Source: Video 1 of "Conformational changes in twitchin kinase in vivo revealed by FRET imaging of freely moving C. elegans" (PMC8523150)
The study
The authors place a FRET pair in twitchin, a giant protein of the muscle sarcomere, in C. elegans, and build a tracking microscope to measure fluorescence and body curvature together in unrestrained worms. Local curvature stands in for the contraction state of the body wall muscle.

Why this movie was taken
It illustrates the two-camera recording. One worm crawls on agar under a 5x objective while a motorised stage is driven to follow it. Left: near-infrared brightfield, used for body outline and posture. Middle (cyan): mCFP, the donor. Right (yellow): mCitrine, the acceptor, recorded while only the donor is excited. A separate, bright GFP marker in the pharynx (myo-2 promoter), used for tracking, can also appear in the fluorescence channels; it is not the FRET sensor. The strain shown is not stated. The methods give about 20 fluorescence frames per second and 50 ms exposure; playback speed is not stated. No clock or scale bar.

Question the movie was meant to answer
Can posture and both fluorescence signals be followed together in a freely moving worm, and how do they look as it moves?

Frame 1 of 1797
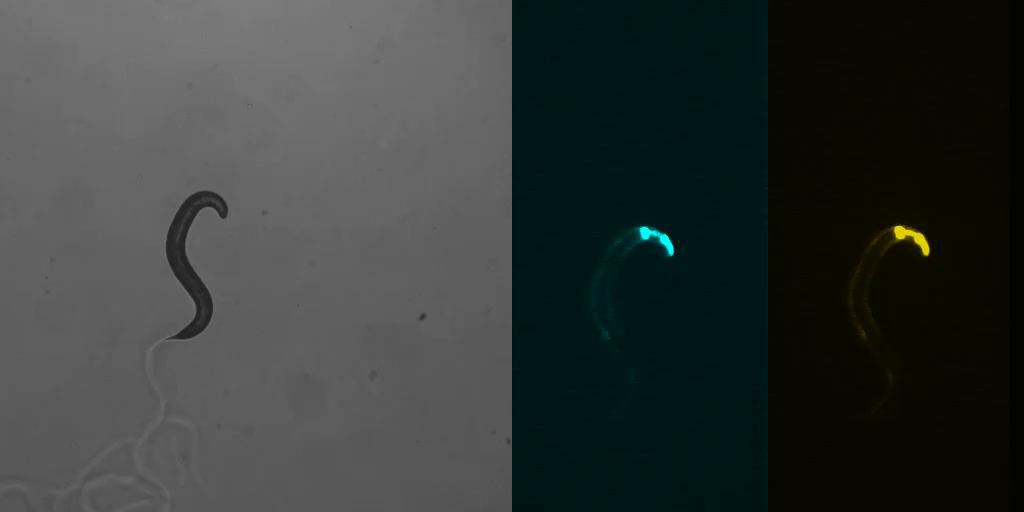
The worm bends by shortening the body wall muscle on one side, dorsal or ventral, while the opposite side relaxes and lengthens. It lies on its side on agar, so these bends fall in the plane of view, and in forward crawling they are known to travel from head to tail and push against the groove the body presses into the surface. Inside each muscle cell, twitchin sits along the myosin filaments of the A-band. It carries a kinase that other work suggests is opened by mechanical strain. A donor-acceptor pair within the protein should change its energy transfer if that region stretches, so the experiment asks whether the mCitrine/mCFP balance follows local curvature.

Here the worm holds an S, with its head hooked tightly and an opposite bend in the rear half, so muscle on opposite sides is probably shortened at the two bends. A sinuous track leads away from the tail, suggesting it arrived crawling forward. The brilliant two-lobed pharynx is the GFP marker and says nothing about twitchin. Behind it, two faint bands follow the body edges in the acceptor channel, as expected of dorsal and ventral muscle, though gut autofluorescence may contribute. One frame cannot show any strain-dependent change.

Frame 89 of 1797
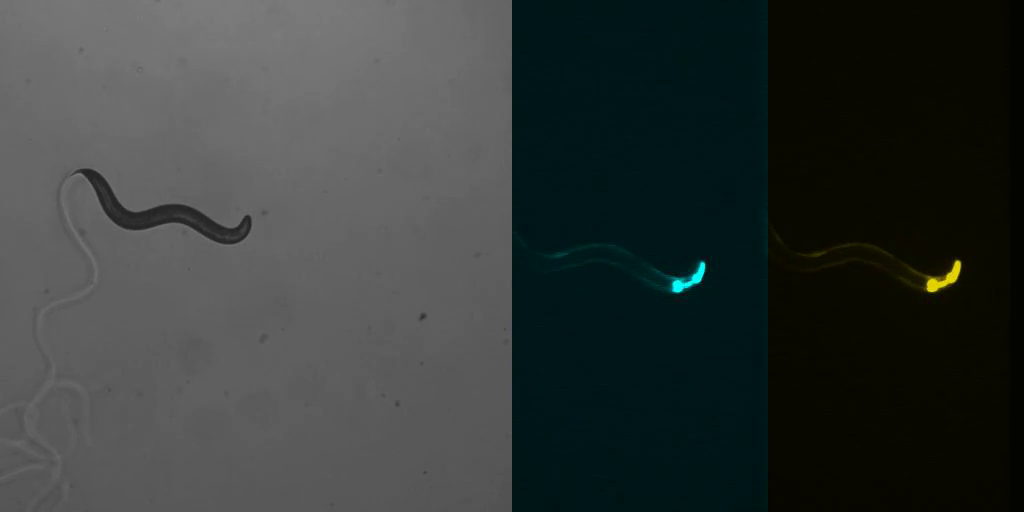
The worm crawls forward by passing bends backward along its muscle, which supports the earlier inference from the track. The deep bend behind the head at the start moves through midbody and reaches the tail, while the groove left behind keeps that same curve: the bend stays nearly fixed on the agar as the body slides through it. Successive muscle cells on one side therefore probably shorten and relax in turn, driven by motor neurons and body-bend feedback known from other work. Because this first bend is much deeper than those that follow, it also reorients the worm to a new heading; the head meanwhile swings to alternate sides and seeds shallower bends.

Both muscle bands stay traceable in mCFP and mCitrine, although the tail leaves the fluorescence view. Their patchy brightness shows no clear opposite donor and acceptor change; local thickening of shortened muscle or focus could brighten both, so any twitchin strain signal needs the measured ratio.

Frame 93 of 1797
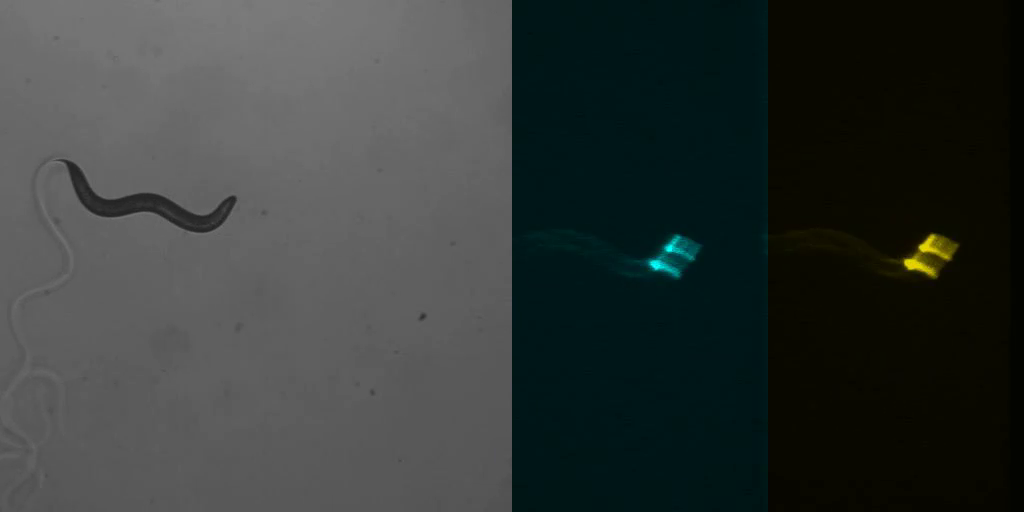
The worm continues forward while its head swings out of its hook: the nose, which pointed sharply to one side, now leans toward the direction of travel. The neck muscle on the inside of that bend is probably relaxing as the opposite side starts to shorten, which would begin the next, alternating bend. The body bends behind it keep nearly the same shape, and the tail slides only slightly along its groove, so this is a small part of one crawling cycle, with the fastest shape change at the head.

The pharynx has not widened, nor have the muscle bands lost twitchin or changed its conformation. The stage moved during the fluorescence exposure, drawing the two GFP-filled bulbs into parallel streaks and spreading the muscle light into fainter, blurred bands in both mCFP and mCitrine alike. Dorsal and ventral muscle can no longer be separated cleanly, so this moment gives posture but no trustworthy local strain reading.

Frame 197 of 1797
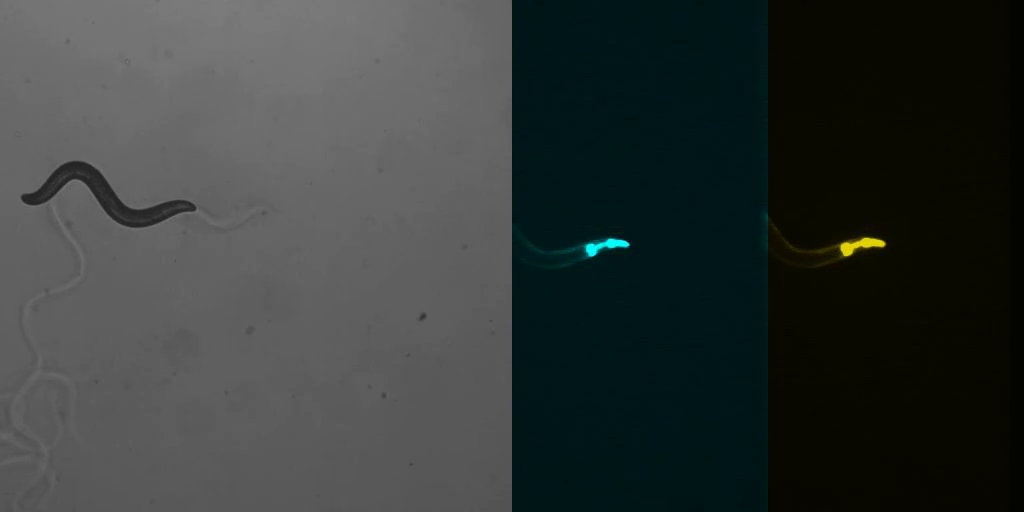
The worm stops advancing and reverses. Its forward progress fades over about 30 frames as it straightens its head; from about frame 130 it backs up tail-first, reaching full backward speed near frame 142 and leaving an empty groove ahead of its nose a little over two fifths of a body length long. The wave has changed direction too: the curve in the rear third now travels through midbody to the neck, while a new, deeper bend forms behind it as the tail rounds the old arch. The tail then leaves that groove and cuts a new path, so posterior muscle is probably being bent actively rather than just guided by the agar.

In other work, reversal interneurons such as AVA drive A-type motor neurons, while forward crawling uses B-type (PMC5780044). The trigger is not visible; a spontaneous switch or avoidance of the short-wavelength excitation light are both possible.

With motion blur reduced, both muscle bands are resolved again in mCFP and mCitrine, with no clear opposite change by eye as the bends pass.

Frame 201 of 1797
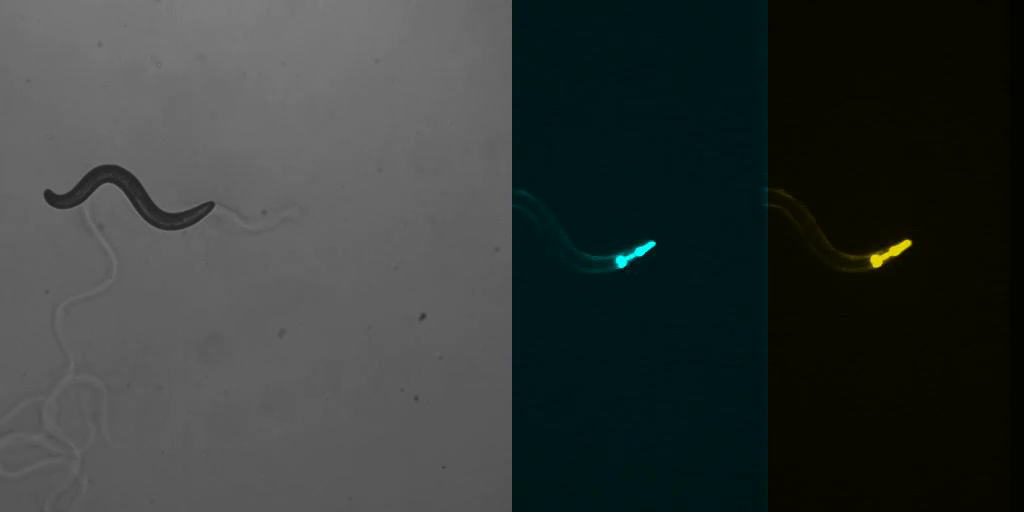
The worm is still reversing: measured against the marks in the agar, the nose withdraws a little further from its empty groove and the tail tip pushes on by a similar small amount. The midbody arch and the opposite bend in front of it stay almost fixed on the agar, so the body slides backward through them and each bend passes to muscle nearer the head. The slight bend at the head has run off the nose, which is why the pharynx now lies straight along a slanted head. At the other end, the tail curls to the side opposite the arch, adding the next bend of the backward wave. Its muscle is probably shortening on that side, as expected if backward drive persists.

The stage briefly smears the fluorescence as it catches up. Once it settles, paired bands can be followed from the neck to the arch in mCFP and mCitrine; the extra length shows better framing, not more twitchin, and no strain change is evident by eye.

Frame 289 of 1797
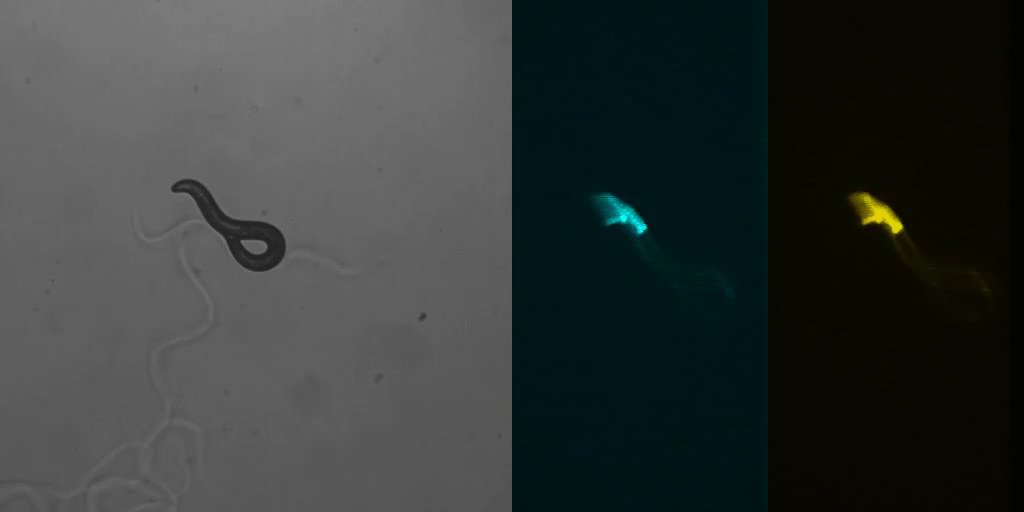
The worm ends its reversal with an omega turn and leaves on a new heading. It backs up a little further, then its head hooks sharply and curls until the body closes into a loop. The tail withdraws along its own groove as the head curls, so forward crawling has resumed. The head then slides along the rear body, and the closed bend moves from neck to rear half while staying near the end of the old groove. The front half now points largely back the way the worm came, with a slight bend at the nose.

Muscle inside the loop is probably strongly shortened. In other work such turns are usually ventral, involving neurons such as SMD and RIV; the side cannot be identified here.

While the loop is sharp, its inner band looks brighter than the outer in both mCFP and mCitrine. That parallel rise fits sensor crowding in shortened muscle, or focus and autofluorescence, rather than evident FRET change. Stage motion now blurs the bands.

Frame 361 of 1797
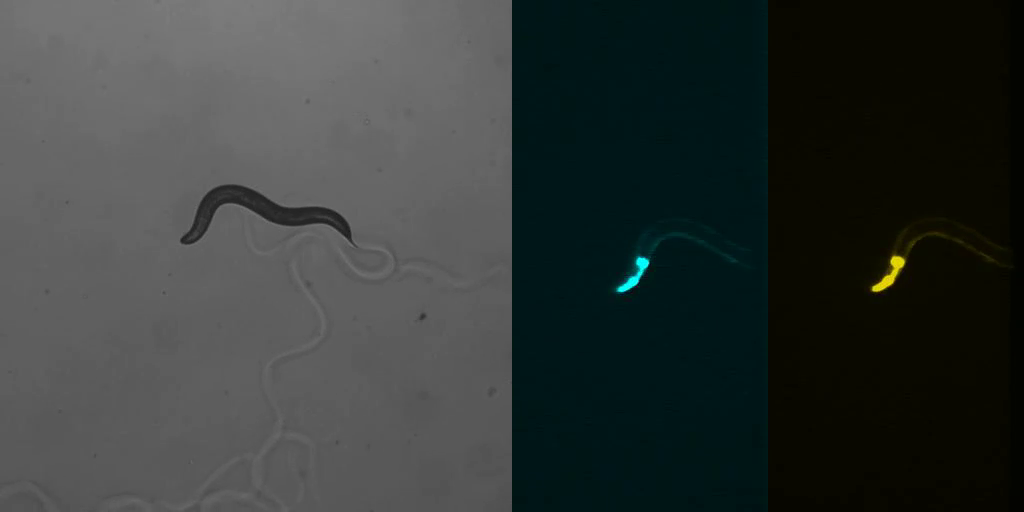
The worm finishes its omega turn by crawling forward out of it. The tight bend stays put on the agar while the rear body slides through and uncurls, leaving a U-shaped groove behind the tail, so it reaches successively more posterior muscle, as in ordinary crawling. Meanwhile the head swings to alternate sides and each swing travels backward as a new bend: an early neck arch passes to the rear body. The latest swing is deeper and on the same side as the omega's inside, steering the worm away from its exit heading; the nose already starts the counterbend. Head motor circuits probably set this steering, with B-type neurons and body-bend feedback propagating it.

With less stage blur, one muscle band looks brighter in both mCFP and mCitrine, on the omega's inner side, even where that side lies outside a bend. On top of this fixed difference, each band is roughly a third brighter, or more, when it lies on the inside of a bend. The fixed part favours anatomy, body tilt or autofluorescence; the part that follows bending fits sensor crowding or thickening in shortened muscle, though focus may contribute. Both channels rise together, and no opposite FRET change is evident.

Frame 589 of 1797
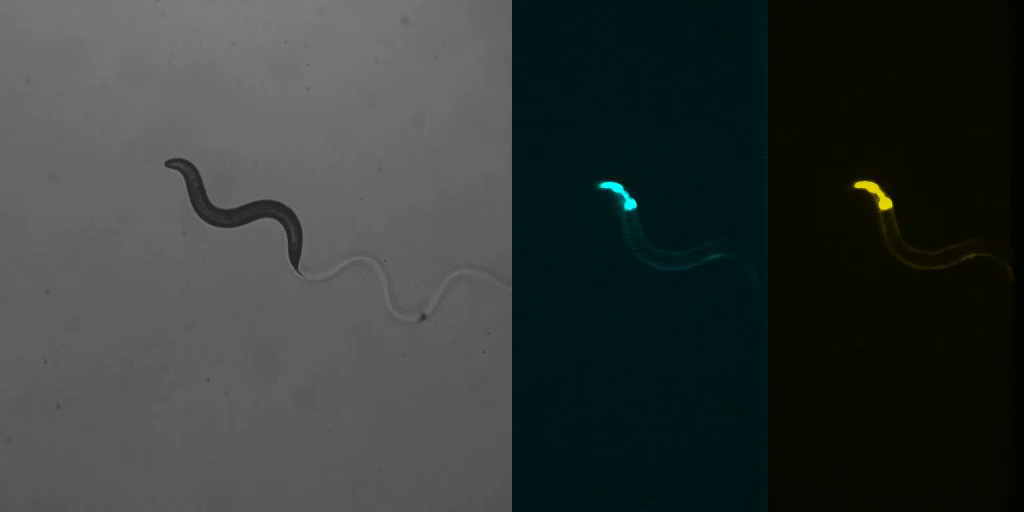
The worm settles into sustained forward crawling, with no reversal or closed turn. Its head bends alternately to either side, and each bend passes backward along the body before the tail leaves it as one curve of the groove. About three and a half cycles pass, roughly 63 frames each, carrying the worm a little over two body lengths along its path. The bends are not all equal: midway, one head swing to the side opposite the omega's inside bends the neck by about 145 degrees. The swings around it offset most of this, so the heading shifts by only about 30 degrees. Dorsal and ventral muscle probably alternate under B-type motor neuron drive, with the head rhythm and body-bend feedback keeping the wave ordered.

Twitchin in a given muscle region should thus meet repeated shortening and lengthening, a better test of strain than a single turn. A brighter patch just behind midbody keeps the same body position and side in both mCFP and mCitrine, so its place is anatomical. Its brightness nevertheless rises by about 40% whenever its side becomes the inside of a bend, and the opposite band does the same in turn. This fits sensor crowding or thickening in shortened muscle, with focus a possible contributor. Because both channels rise together it is not a FRET change; any FRET cycle still requires the measured ratio.

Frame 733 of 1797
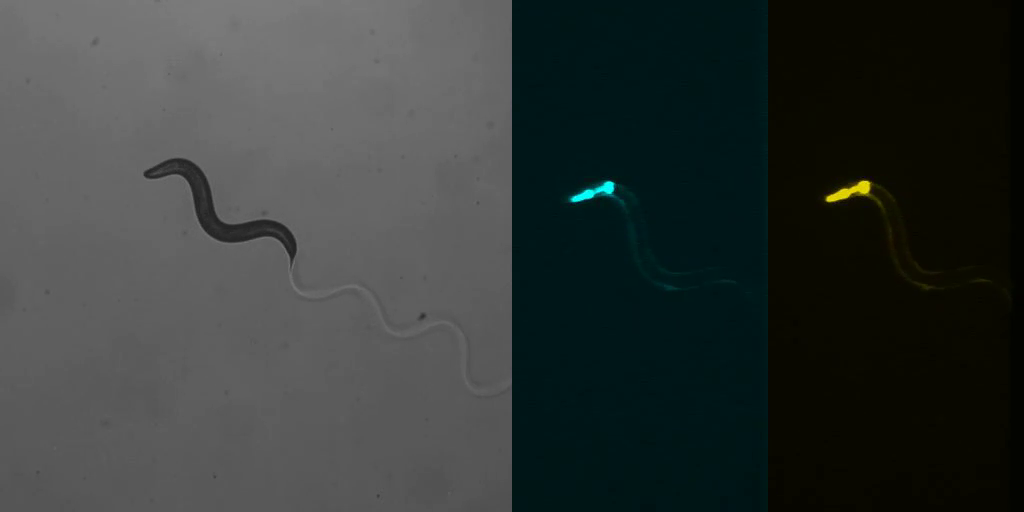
The worm keeps crawling forward and completes a little over two more wave cycles, with no reversal or deep turn. The nose swings to either side of the diagonal heading, and each neck bend passes through midbody and out at the tail into the groove. Similar postures return about every 66 movie frames, so the rhythm is steady rather than merely repetitive. At one movie frame per fluorescence exposure, a cycle would last about 3.3 seconds and the worm would cover about 0.17 body lengths per second, plausible for crawling on agar, but playback rate is not stated. The network probably stays in its B-type forward state, with dorsal and ventral muscle taking turns at each position.

The pharynx flexes with the neck and straightens between swings, probably carried passively by body wall muscle. The brighter patch recurs at the same place on one band in mCFP and mCitrine, on the outer side of one bend and later the inner side of the next. It is about 40% brighter when inside, and the opposite band brightens in its own turn, so muscle brightness has a fixed anatomical part and a part that cycles with shortening. The rise is shared by donor and acceptor, and no opposite change is evident.

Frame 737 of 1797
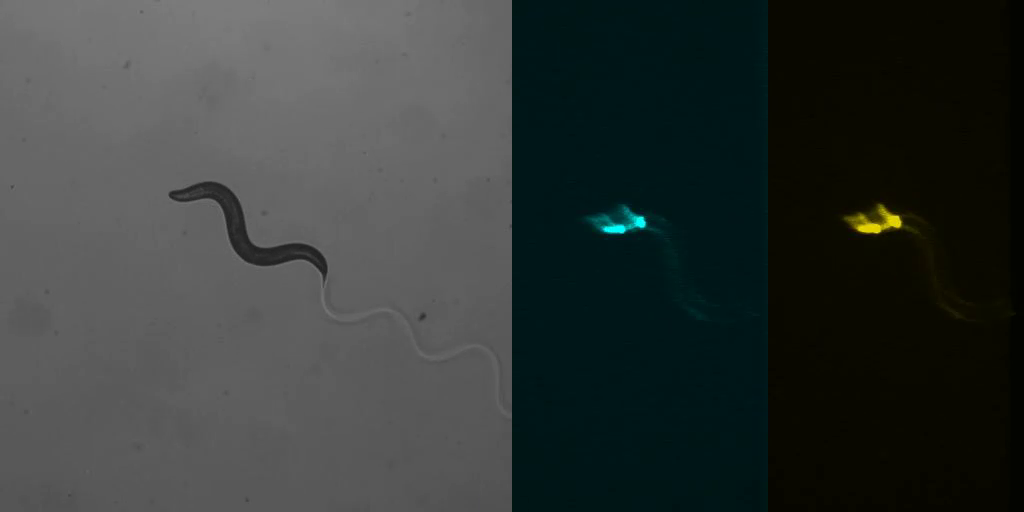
The worm continues its forward wave, covering only a small part of a cycle. Measured against marks in the agar, the nose advances and the tail draws up its groove by similar small amounts, roughly 3% of a body length, while the neck and midbody bends stay almost fixed on the agar. That advance matches the steady rhythm noted earlier, so the body is sliding through its own curves with little slip. The nose also lifts out of its slant and levels with the head. Muscle on the inside of the neck bend is probably relaxing at its front end as the opposite side starts to shorten, seeding the next bend.

The split, jagged pharynx and the fading of the muscle bands in both mCFP and mCitrine come from stage motion during the exposure, not from pharyngeal pumping, loss of twitchin or a FRET change. Posture can still be read here, but not local strain.

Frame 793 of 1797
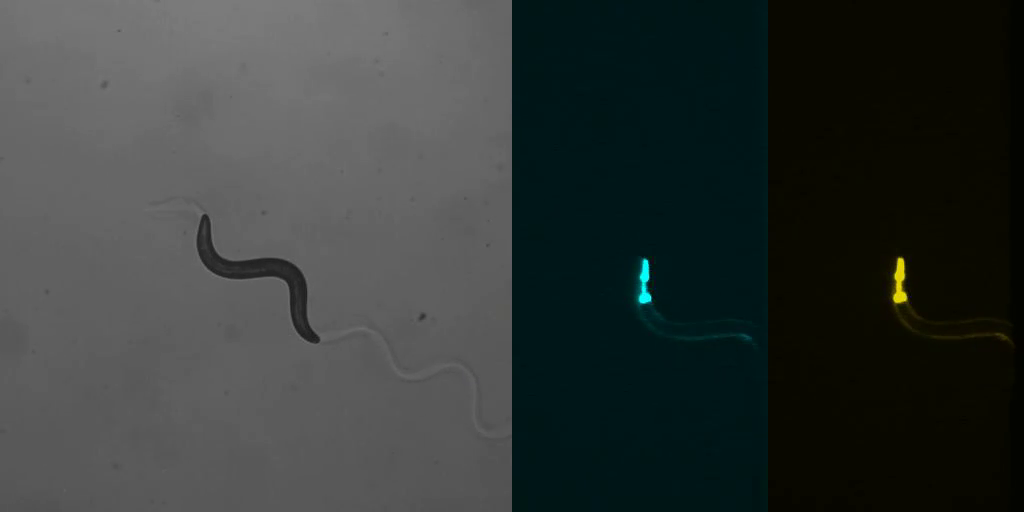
The worm breaks off its forward rhythm and reverses for the second time. The nose first curls into the counterbend I described as seeding the next wave, but that bend never passes backward: forward progress slows and stops near frame 750, the head straightens, and the body backs up, leaving an empty groove ahead of the nose about a third of a body length long. The midbody bends stay nearly fixed on the agar as the body slides backward through them, so each bend passes to more anterior muscle and the neck bend runs off the nose. The tail largely re-enters its old groove instead of cutting a clearly new path as in the first reversal.

A-type motor neurons have probably taken over from B-type; no trigger is visible.

The brighter patch keeps its body position in mCFP and mCitrine while its side goes from the outside of one bend to the inside of its neighbour, so its place is set by anatomy; that does not rule out a change in its brightness as the muscle shortens. No opposite FRET change is evident by eye.

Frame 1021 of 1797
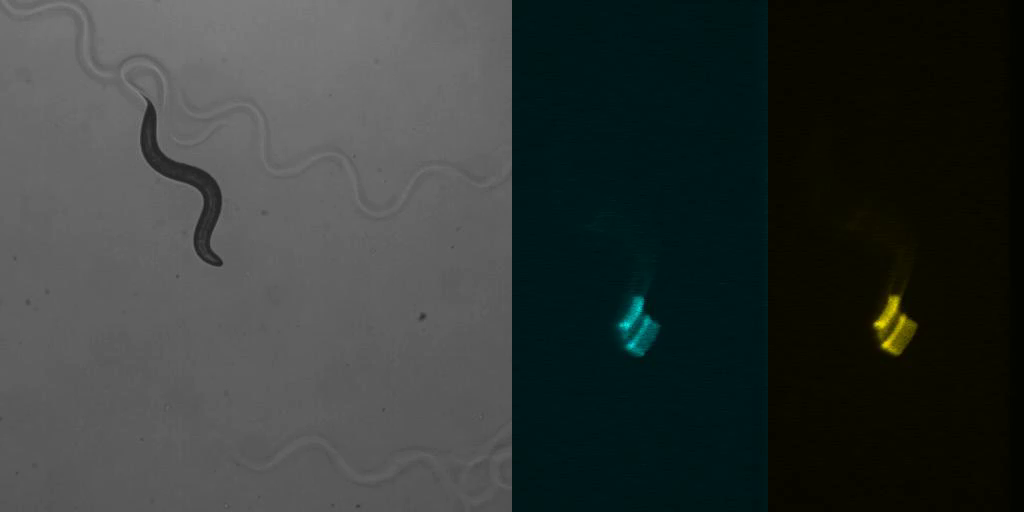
The worm completes a long reversal, makes a second omega turn and crawls away. It backs up until the empty groove ahead of its nose is roughly one and a quarter body lengths long, measured along its curves. Nearly the same posture returns after about 72 frames, somewhat slower than the 63 to 66 frames of forward crawling. In other work, forward and backward movement are driven by different oscillators, with A-type motor neurons generating the backward rhythm (PMC5780044). The tail, first following its old groove, later strays from it by more than a body width and leaves a short spur, again suggesting active bending. The head then hooks and the body closes into a loop; as the worm exits forward, the bend passes to the tail and the heading turns by about 150 degrees. In other work, longer reversals more often end in omega turns, an escape-like reorientation (PMC3614513).

The loop's inner band looks brighter in mCFP and mCitrine. That side was already brighter before the turn, and shortening probably adds to it, so brightness alone cannot report strain. Both omegas bend toward this same side, consistent with ventral bias. A stage step now smears the bands, preventing any FRET reading at this moment.

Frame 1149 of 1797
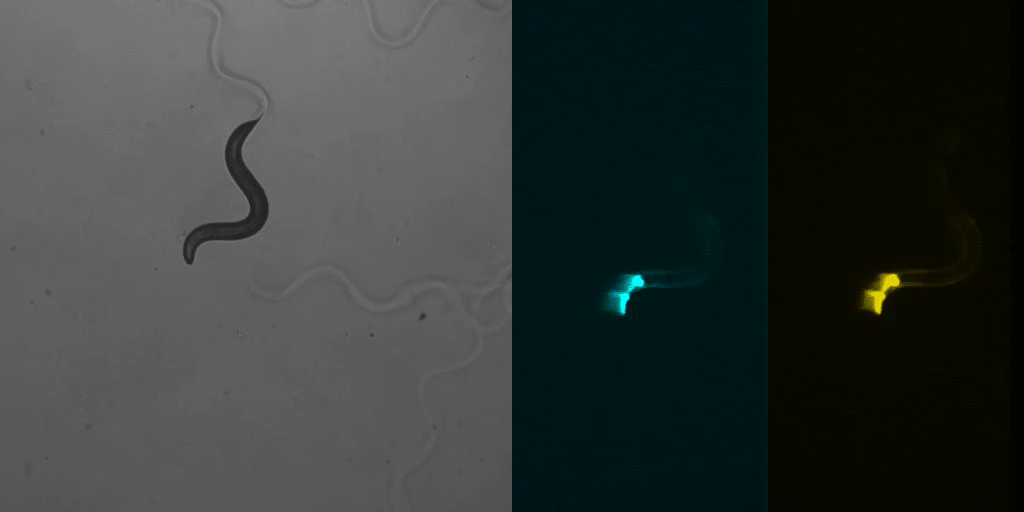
The worm has settled back into forward crawling after the omega turn, passing about two bend cycles tailward and carrying itself nearly a body length. Similar postures return after roughly 63 frames, much like forward crawling before the reversal, so forward drive, probably B-type, seems to have resumed without a lasting change in tempo.

The last two head swings to the side opposite the omega's inside are deep, bending the neck by about 110 degrees, while swings to the other side are shallower. The most recent one hooks the nose sharply, then passes into the anterior body while staying almost fixed relative to the agar grooves. The front third therefore runs almost crosswise to the recent path, and the nose already bends the other way. Head muscle has probably contracted more strongly on one side, steering the worm without a reversal.

Both muscle bands are resolved in mCFP and mCitrine through most of this run, with no opposite change by eye. Brief stage steps smear the pharynx again, including near the end, just when the body holds a deep bend.

